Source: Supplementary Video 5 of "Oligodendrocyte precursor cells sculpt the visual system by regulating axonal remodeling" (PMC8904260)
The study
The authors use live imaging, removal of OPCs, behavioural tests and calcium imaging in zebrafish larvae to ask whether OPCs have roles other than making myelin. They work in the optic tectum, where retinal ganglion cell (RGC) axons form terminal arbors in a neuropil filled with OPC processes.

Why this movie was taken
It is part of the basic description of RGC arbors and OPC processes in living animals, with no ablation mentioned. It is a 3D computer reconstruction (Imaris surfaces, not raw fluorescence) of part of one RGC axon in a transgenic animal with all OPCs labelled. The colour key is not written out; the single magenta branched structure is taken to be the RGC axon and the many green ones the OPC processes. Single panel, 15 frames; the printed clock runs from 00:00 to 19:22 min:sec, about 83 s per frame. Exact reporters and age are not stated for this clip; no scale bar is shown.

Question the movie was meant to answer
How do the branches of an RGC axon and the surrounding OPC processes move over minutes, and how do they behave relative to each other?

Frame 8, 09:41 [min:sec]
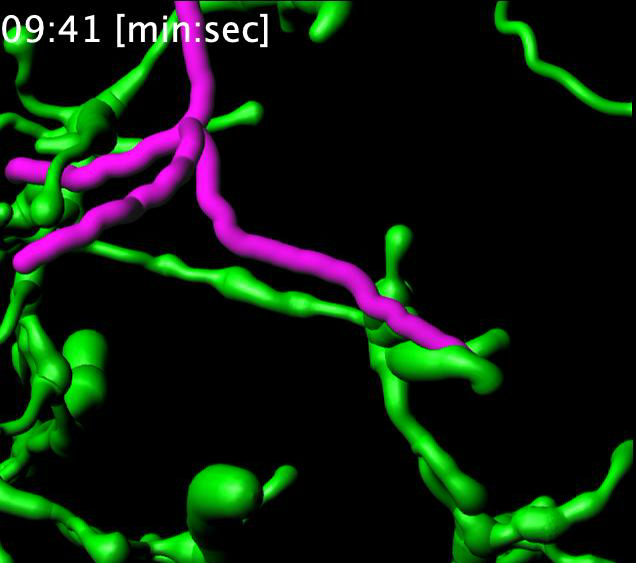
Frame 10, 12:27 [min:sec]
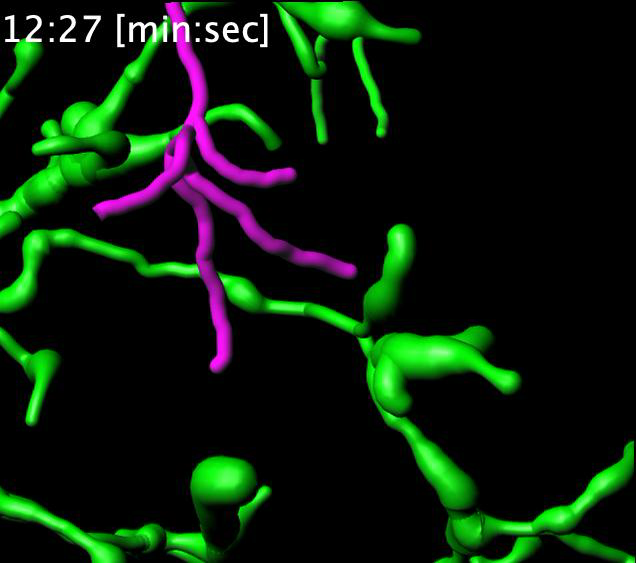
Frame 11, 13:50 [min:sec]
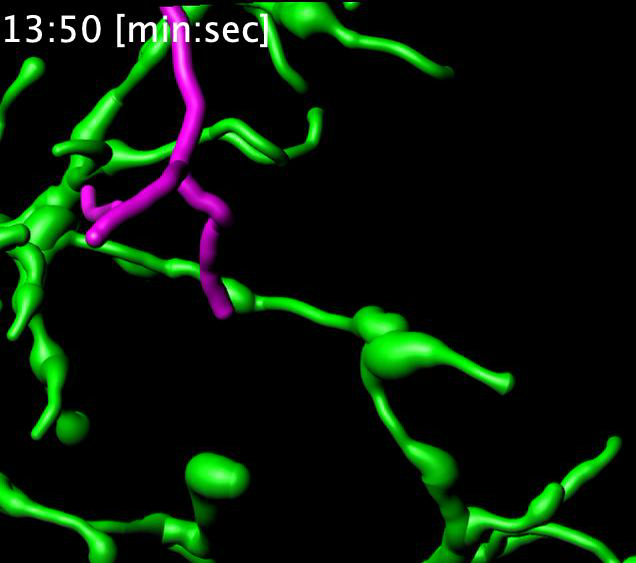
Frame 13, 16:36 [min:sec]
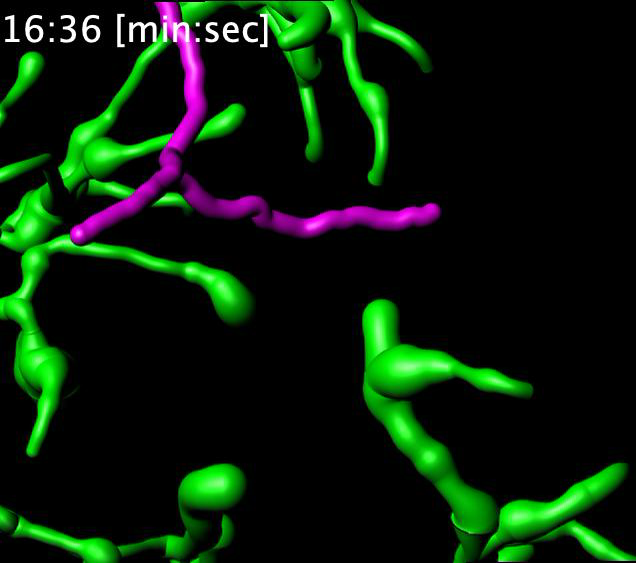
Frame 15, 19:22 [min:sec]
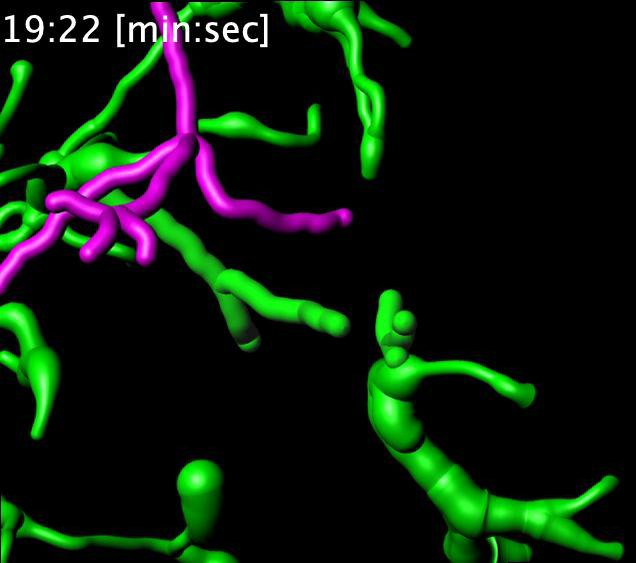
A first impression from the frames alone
A stationary swelling marks the break site minutes beforehand, so the later bulb may not be a retraction bulb. Seen: a swelling appears on the still-continuous bridge at 08:18 and stays at nearly the same place at 09:41, 11:04, 12:27 and 13:50. The span between it and the branch point is lost at 15:13, and the swollen end left behind, and then the sprouting and fork site at 17:59 and 19:22, lie at almost the same location. The tangle-side half therefore barely retracts, and the swelling precedes the break. This revises the reading of a retraction bulb. Inference: a varicosity anchored by adhesion or holding organelles could be a preset stopping point and regrowth hub, or beading may precede failure of the thin neck beyond it.

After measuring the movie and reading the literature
Glial thread swells before it breaks nearby
In one event in a living fish brain, a thin process of an oligodendrocyte precursor cell swelled at one spot about seven to ten minutes before the stretch beyond it disappeared, and the swelling stayed almost in place and then put out new branches.

What could not be tested comes first. This is one event in one animal. There is no marker for organelles or adhesion, no raw stack, and no count of breaks beside beads against random points. Nothing below shows cause or a general rule.

The clip is a computer tracing, so the first question was whether the swelling exists in fluorescence. It does. Supplementary Video 4 is the confocal projection of the same field on the same clock, and the bridge can be found in it. In the tracing, a bead of about 43 px stands on a 14 to 17 px thread at 08:18 and remains through 13:50; the part beyond it is gone at 15:13. In raw OPC signal the spot more than doubles at 06:55, one frame earlier than the reader stated. The neck fades from 13:50 and reaches background only at 16:36 to 17:59. The smoothed peak stays within about 0.4 um from 06:55 to 19:22. New sprouts then leave from this spot.

Some measurements weaken the picture. The right branch and the proximal bridge brighten at about the same time, and 5.6% of 248 comparable sites brighten as much. The neck brightens before it fades. The brightest pixel lies off the site in frames 4, 5 and 8. The swelling loses half its signal just after the clip ends (frame 16). Drift, saturation and red bleed-through at onset do not explain it.

The branch across the gap withdraws about 1.4 um by the end of the clip and about 6 um by half an hour after 12:27. The tangle side barely moves, so the contrast is clear later and modest within the clip.

The reader's observation stands; the interpretation stands in part. A swelling that precedes the break was not made by retraction after it. But its signal grows about 65% between 13:50 and 19:22, so it may also have taken in part of the lost neck. Ordinary beading of a thin process, with smaller beads about 1.5 um away, is the simplest reading. An anchored hub is possible and untested. Axon overlap peaks as the neck fades but is absent at onset.

At least one other swelling in the clip was not followed by a break. Fig. 2a shows the bead without comment and stops before the break. The nearest paper opened reports docked RNA granules that mark branching sites in axons; beads on thin membrane tubes are also known. What is left as new is a single OPC example.

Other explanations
(1) Anchored hub (adhesion, contact site, mitochondrion). For: near-fixed position, sprouts there, small thickening in frames 1-3, a maximum near x 764-769 to about frame 32. Against: no marker; late identity uncertain as the tangle grows; 2D maximum off-site in frames 4, 5 and 8. Probability 0.2.
(2) RGC axon contact causes swelling or break. For: red over the site rises in frames 9-12 (16.7, 20.6, 38.3, 20.9; baseline about 7-11), peaking at frame 11 as the neck fades. Against: no red rise at onset; overlap in projection only. Any role 0.1.
(3) Tracing artefact. For: traced links elsewhere come and go between frames 1 and 6 and the tracing breaks one to two frames before the raw neck reaches null. Against: raw kymograph shows bead and loss. Under 0.05.
(4) Overlying process, local focus or brightness change. For: right branch and proximal bridge brighten too, 5.6% of sites rise as much. Against: blob, stem and tangle are steady, bead lies on the bridge in 3D at 08:18. Probability 0.1.
(5) Moving retraction bulb. Against: tangle-side end moves no more than about 0.4 um; the far branch moves about 1.4 um by frame 15 and about 6 um by frame 34. Within the clip itself this contrast is modest.

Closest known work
Nearest opened: PMC5563073 (passages). In Xenopus RGC axons, docked RNA granules mark sites of new branch emergence (84% of protrusions, 16% of random sites) and mitochondria gather there. Same: a local stationary site precedes sprouting. Differs: axons; no swelling or break. What is left as new: one OPC process example in which a bead precedes loss of the span beyond it and then sprouts.
PMC11150666 (passages): zebrafish pre-myelinating oligodendrocyte processes extend, retract and stall; contacts last longer at axon varicosities. Differs: varicosities are on the axon.
PMC7018976 (passages): model of beads on membrane nanotubes, with review of tension-driven pearling. Differs: theory, no OPCs.
Not opened, abstracts only: PMC7618902 (myelin swellings can resolve), PMC3676349 (severed oligodendrocyte processes regenerate in vitro), PMC4181976 (OPC processes retract on glial contact).
Ten open-access title and abstract searches found no report of the sequence in OPCs; that is a limited search.

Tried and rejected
Recoil at the break: not claimed, left-edge track gappy. Right-branch tip in frames 1-11: threshold component merges and splits, usable only in frames 8, 10 and 12 onwards. First kymograph script failed. Whole-field brightening null: 5.6% of sites pass, so brightening alone is not evidence. Mass balance between neck and bead: not claimed, since the display is a compressed 8-bit projection. Search for other breaks beside beads in Video 4: not done, projection too dense to trace. Identity of the bead after frame 19: not claimed.

